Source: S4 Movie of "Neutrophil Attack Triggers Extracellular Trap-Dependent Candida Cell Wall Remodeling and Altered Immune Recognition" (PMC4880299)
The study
The authors incubate hyphae of the fungus Candida albicans with mouse bone-marrow neutrophils in imaging dishes, and study how the fungal cell wall and its recognition by immune receptors are affected by the encounter.

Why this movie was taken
It is part of the basic description of what happens to cell wall protein when neutrophils meet hyphae. The fungus is live and carries Hwp1-GFP (green), a fusion to a protein present in the hyphal cell wall. It was also labelled with streptavidin-Alexa 647, which is not shown here. This is a single panel with the green channel only; the preceding movie is described as green plus DIC. The neutrophils carry no stated green label, so their position and time of attachment cannot be read directly from this version. Frames are one minute apart, 18 frames in all, binned 2x2, on a stage heated to 37°C. No clock or scale bar is printed. It is one representative of 33 timelapses.

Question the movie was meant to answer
Does the Hwp1-GFP signal in the hyphal wall change over time in the presence of neutrophils, and if so, where and how fast?

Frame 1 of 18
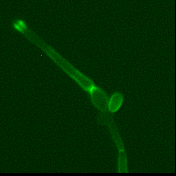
The system is a live *Candida albicans* filament sharing a dish with mouse neutrophils, which are unlabelled in this view. In other work, Hwp1 is a hypha-associated adhesin of the GPI class, whose members are linked covalently to wall β-1,6-glucan (PMC2649418). Once anchored, it should stay largely where it was laid down, while growth adds new wall mainly at the tip. Neutrophils attack hyphae too long to engulf with oxidants, proteases and extracellular traps. The experiment asks whether that encounter changes this wall protein locally, as part of a wider change in what immune receptors can recognise.

At this moment Hwp1-GFP outlines the hypha as two lateral edges with a dimmer interior, as expected for protein in the wall. The hypha arises from a fainter elongated basal cell, beside a strongly outlined oval cell; both sit on a rounded, barely labelled cell, probably the original yeast, from which a weakly labelled, septate second filament leads away. Signal is strongest near the apex and at the junction with the basal cell, with a dim stretch just behind the apex. The companion transmitted-light movie of this same field shows no neutrophil near the fungus yet, so this uneven pattern probably reflects how the hypha laid down Hwp1, perhaps recent secretion near the tip, rather than an attack already under way.

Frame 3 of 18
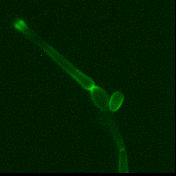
The fungus meets its first neutrophil while its Hwp1-GFP stays in essentially the same places, as expected for protein already anchored in the wall. In the companion transmitted-light view, no neutrophil touches the hypha in frame 2, but by frame 3 one lies against the shaft just behind the apex. First contact therefore produces no visible local loss or new patch yet. The labelled apical patch and the junction with the basal cell remain the strongest sites.

The distance between those two sites does not change. In other work, *C. albicans* hyphae near 37°C lengthen by about 0.4 µm per minute (PMC7643834), but two minutes is too short, and the labelled patch too blunt a marker of the tip, to tell whether this hypha is growing.

The second filament, the oval cell and the junction all dim together by about a tenth between frames 2 and 3, and the background falls at the same moment. A common change in illumination explains this better than protein loss from the wall.

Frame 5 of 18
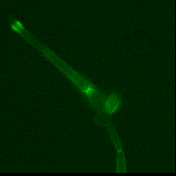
The fungus is shifted as neutrophils take hold of its tip, with only a hint of change in its wall. It holds still for the first minute, then between frames 4 and 5 the junction and oval cell move nearly twice as far as the apical patch or the septum of the second filament. Uniform stage drift would not do that. The companion transmitted-light view shows one neutrophil lying along the distal shaft at frame 4 and one wrapped over the tip at frame 5, with another beside it and none near the base. The larger swing of the base could therefore be the filament turning about a gripped tip, although flow remains possible.

The basal cell's outline fades while the second filament sharpens, and the oval cell shows a smaller inner outline within a halo. The whole field changes focus at this moment, so these are not signs of Hwp1 loss.

The apical patch resolves into two bright edges around a dimmer core, which points to Hwp1-GFP in a sleeve of wall rather than mainly in cargo inside the tip. Relative to the untouched oval cell and second filament, the patch weakens by about a tenth as the neutrophil covers it, too little to call loss with confidence. The rest of the shaft keeps its signal.

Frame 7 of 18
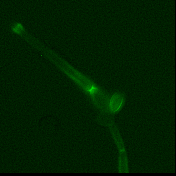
The hypha begins to lose Hwp1-GFP from its wall, in a wave that moves from the apical end toward the base. The companion transmitted-light view shows a neutrophil stretched over the distal half of the shaft at frame 6 and over the middle at frame 7. Within the first minute the stretch behind the apex loses about 40% of its signal relative to the untouched oval cell and second filament. By frame 7 the mid-shaft has lost nearly half, and the half-loss point has moved from about 37% to 55% of the way from apical patch to junction, trailing the neutrophil's leading edge.

The wall beside the junction keeps its signal and gains distinct edges. The loss remains when signal is summed across the filament's width, so neither tilt nor bleaching explains it well. The apical patch, covered by a neutrophil at frame 5, also falls by about a third and stays dim after that contact ends. A crawling neutrophil could do this by cutting Hwp1 with proteases or by destroying GFP with oxidants.

The fungus is also swung about. The apex shifts first, then the junction, oval cell and second filament move more, as expected if the neutrophil tugs while it crawls. The round outline off to the side is a rounded neutrophil that does not touch the fungus.

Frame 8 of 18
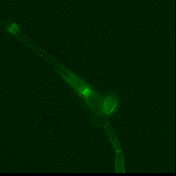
The hypha keeps losing Hwp1-GFP as the attack front moves basalward. In this minute the mid-shaft falls from about half to a quarter of its starting signal, relative to the untouched oval cell and second filament, and the half-loss point advances to about two thirds of the way to the junction. The companion transmitted-light view shows neutrophil spread over much of the shaft, up to about three quarters of the way to the junction. The loss therefore lies behind the cell's leading edge. The junction and the wall beside it keep their signal, which argues against general bleaching or loss of focus.

The fungus is also carried sideways and slightly flexed, in its largest one-minute shift yet. The junction and oval cell move together and farthest; the apex and the second filament's septum move the same way but less. That is a bend rather than stage drift, and the rounded neutrophil lying free beside the fungus stays almost in place. The attached neutrophil probably pulls the filament as it crawls, though flow could add to it. The paired edges near the junction blur with this movement, which is mostly focus. No new Hwp1 patch appears.

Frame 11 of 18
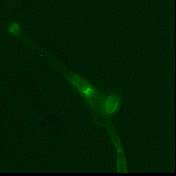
The hypha's loss of Hwp1-GFP completes its advance toward the base and stops. The half-loss point moves from about two thirds to three quarters of the way from apical patch to junction by frame 10, then holds at frame 11, leaving a short labelled segment beside the junction. The companion transmitted-light view explains the stop: the neutrophil gathers into a rounded body around the mid-shaft, with its basal edge at about the same place, and no longer advances. The faint curved outline in this view is that cell.

It leaves the distal shaft bare, and the intact hypha can be seen there in focus, so the dark stretch is neither tilted away nor hidden by a neutrophil. Its signal does not return during these minutes. That weakens reversible quenching by acid and favours cutting of Hwp1 by proteases or lasting oxidation of GFP. With no neutrophil on it, the apical patch also stops fading, at about half its original signal relative to untouched parts.

The basal cell, oval cell and second filament shift together until about frame 10, then nearly stop, while the apex moves less. No new Hwp1 deposit appears.

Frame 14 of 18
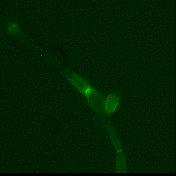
The distal hypha comes under attack a second time, and its apical patch starts losing Hwp1-GFP again. In the companion transmitted-light view a second neutrophil reaches the bare distal shaft at frame 12, moves toward the tip at frame 13 and covers the patch by frame 14. The patch had held steady while uncovered; it now falls by about a quarter relative to the untouched oval cell and second filament. Fading thus resumes as a neutrophil arrives, the strongest sign yet that contact drives it.

The remaining signal along the distal and middle shaft drops almost to background, although the bodies of the two neutrophils may shade the wall a little. The faint curved outline over the dim stretch is the first neutrophil, still rounded around the mid-shaft. The labelled segment beside the junction lies just outside it and keeps its length and signal. Its two wall edges sharpen, so defocus cannot explain the dark shaft. Proteases cutting Hwp1 or oxidants destroying GFP, confined to the contact sites, would fit.

The fungus barely moves until a small shift between frames 13 and 14. No new Hwp1 patch appears, so there is no sign of redeposition.

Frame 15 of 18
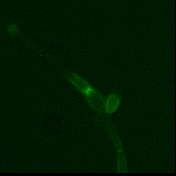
The fungus keeps its Hwp1-GFP contrast between a nearly dark shaft and a labelled segment beside the junction, while the apical patch goes on fading beneath the second neutrophil. The junction, oval cell and second filament all dim together by about an eighth this minute, and the background falls by a quarter. An attack at one contact site would not do that, so most of this is reduced illumination. The apical patch drops about twice as much, nearly 30%, so part of its fading is probably local, although focus may contribute. In the companion transmitted-light view the second neutrophil is wrapped over the distal shaft with the tip protruding, and the first still sits around the mid-shaft, its outline now ragged.

The labelled segment keeps its length and both wall edges, so the loss is not spreading beyond the first neutrophil's contact.

The fungus moves slightly: the basal end, oval cell and second filament shift one way while the apex drifts a little the other. That fits a small rotation, perhaps from the neutrophils gripping the shaft. The oval cell's rim softens while the basal cell's outline clears on one side, so tilt probably contributes. No new Hwp1 patch appears.

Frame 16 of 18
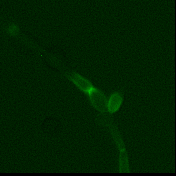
The fungus is swung sideways again, and its Hwp1-GFP pattern travels with the wall. The junction, oval cell and second filament's septum shift together by similar amounts, while the apical patch moves much less, so the filament seems to pivot near its tip. The companion transmitted-light view shows neutrophils wrapped around the distal shaft and mid-shaft, with none at the base. The attached cells probably hold the distal end while the base swings, though flow remains possible.

The labelled segment beside the junction stays the same length as it moves, so loss has not advanced this minute. Its limit follows the fungus and sits at the basal edge of the mid-shaft neutrophil, as expected for a real difference in the wall between attacked and untouched stretches.

The background and the second filament brighten again, so last minute's general dimming was mostly fluctuating illumination or focus rather than bleaching, which would not recover. The apical patch does not share this recovery and grows more diffuse. Because it lies beside the neutrophil covering the distal shaft, continued local loss is the likelier reading, although focus may add to it. The mid-shaft stays nearly dark, with no new Hwp1 patch.

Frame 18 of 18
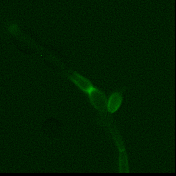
The fungus ends the movie with its Hwp1 pattern largely settled: a nearly dark shaft, then an abrupt step up to the labelled segment beside the junction, which keeps its length and both wall edges. The apical patch dims a little in each of the last two minutes, mostly in step with the background and the second filament. The faint dark edge beside the shaft nearer the apex belongs to the second neutrophil, which the companion transmitted-light view shows wrapped around the distal shaft. The first, still on the mid-shaft, looks ragged and may be breaking down. Apex, junction and oval cell shift slightly one way and then mostly back together, which could be tugging or stage jitter.

Over 17 minutes, the shaft loses nearly all detectable Hwp1-GFP in a wave from apex toward base between frames 5 and 10, following the first neutrophil and stopping where it stopped. The apical patch fades in two steps, each with a neutrophil. Parts never touched dim by about 40%, as expected from bleaching and illumination. In the companion view the true tip advances beyond the patch by roughly 7% of the shaft length, and the oval cell sprouts a short germ tube, so the fungus is alive and growing. Neither new region shows clear Hwp1-GFP.

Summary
*Candida albicans* hyphae display Hwp1, a GPI-class adhesin; such proteins are linked covalently to wall glucan (PMC2649418), so it should persist unless it is removed or its GFP tag stops fluorescing. At 0 min (frame 1), Hwp1-GFP outlines the shaft and is strongest near the apex and at the junction with the basal cell, with a dim stretch behind the apex. The companion transmitted-light movie of the same field shows no neutrophil near the fungus then. One touches the shaft behind the apex by 2 min and one covers the tip at 4 min. From 4 to 9 min (frames 5–10), a neutrophil spreads along the hypha toward the base, and Hwp1-GFP disappears behind its leading edge. The loss stops about three quarters of the way to the junction, where the neutrophil settles. The apical patch halves, holds while uncovered, then fades again from about 12 min as a second neutrophil wraps that end. The junction, oval cell and second filament, never touched, dim together by about 40%, mostly bleaching and illumination. No new Hwp1 deposit appears.

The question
Yes: Hwp1-GFP falls sharply, but locally. Each stretch loses most of its signal within about two to four minutes of being covered, and the front crosses the shaft in about five minutes (compare frames 5, 7 and 10). Beside the boundary, the uncovered segment keeps over 90% of its signal relative to untouched parts. Signal summed across the filament falls in the same way, and the bare distal shaft lies in focus at 8–10 min yet stays dark, so tilt, defocus, bleaching and neutrophil shading cannot explain the loss. The green channel alone cannot show contact; the companion view supplies it. The timing strongly links the loss to neutrophils, but one field without a neutrophil-free control does not prove it. The movie cannot separate removal of the protein from destruction of its fluorescence.

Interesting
1. The loss front stops at the neutrophil's edge, so the damaging agent seems confined beneath the cell. In macrophages, hyphae too long to engulf sit in open phagosomes sealed by an actin cuff, where oxidants form but no acidity was detected (PMC5897098). A similar seal here is a guess. Confidence is high for the match, low for the seal. Test it with labelled neutrophil actin, and with protease or NADPH oxidase inhibitors.

2. Signal does not return when the neutrophil leaves the distal shaft, which argues against simple acid quenching. The study's other movies show streptavidin-Alexa 647 also vanishing under neutrophils, even on UV-inactivated hyphae, so loss of that wall label does not need a living fungus. Cutting of wall protein or oxidation of both fluorophores would fit. Confidence is moderate. An antibody to Hwp1 outside the tag would distinguish them.

3. The apical patch is not the true tip. In the companion view the tip advances ahead of it by roughly 7% of the shaft length, and the oval cell grows a short germ tube, so the fungus keeps growing under attack. Little Hwp1-GFP is visible in this new wall. Confidence is moderate, because focus changes early on. A general wall stain such as calcofluor white would show the growth directly.

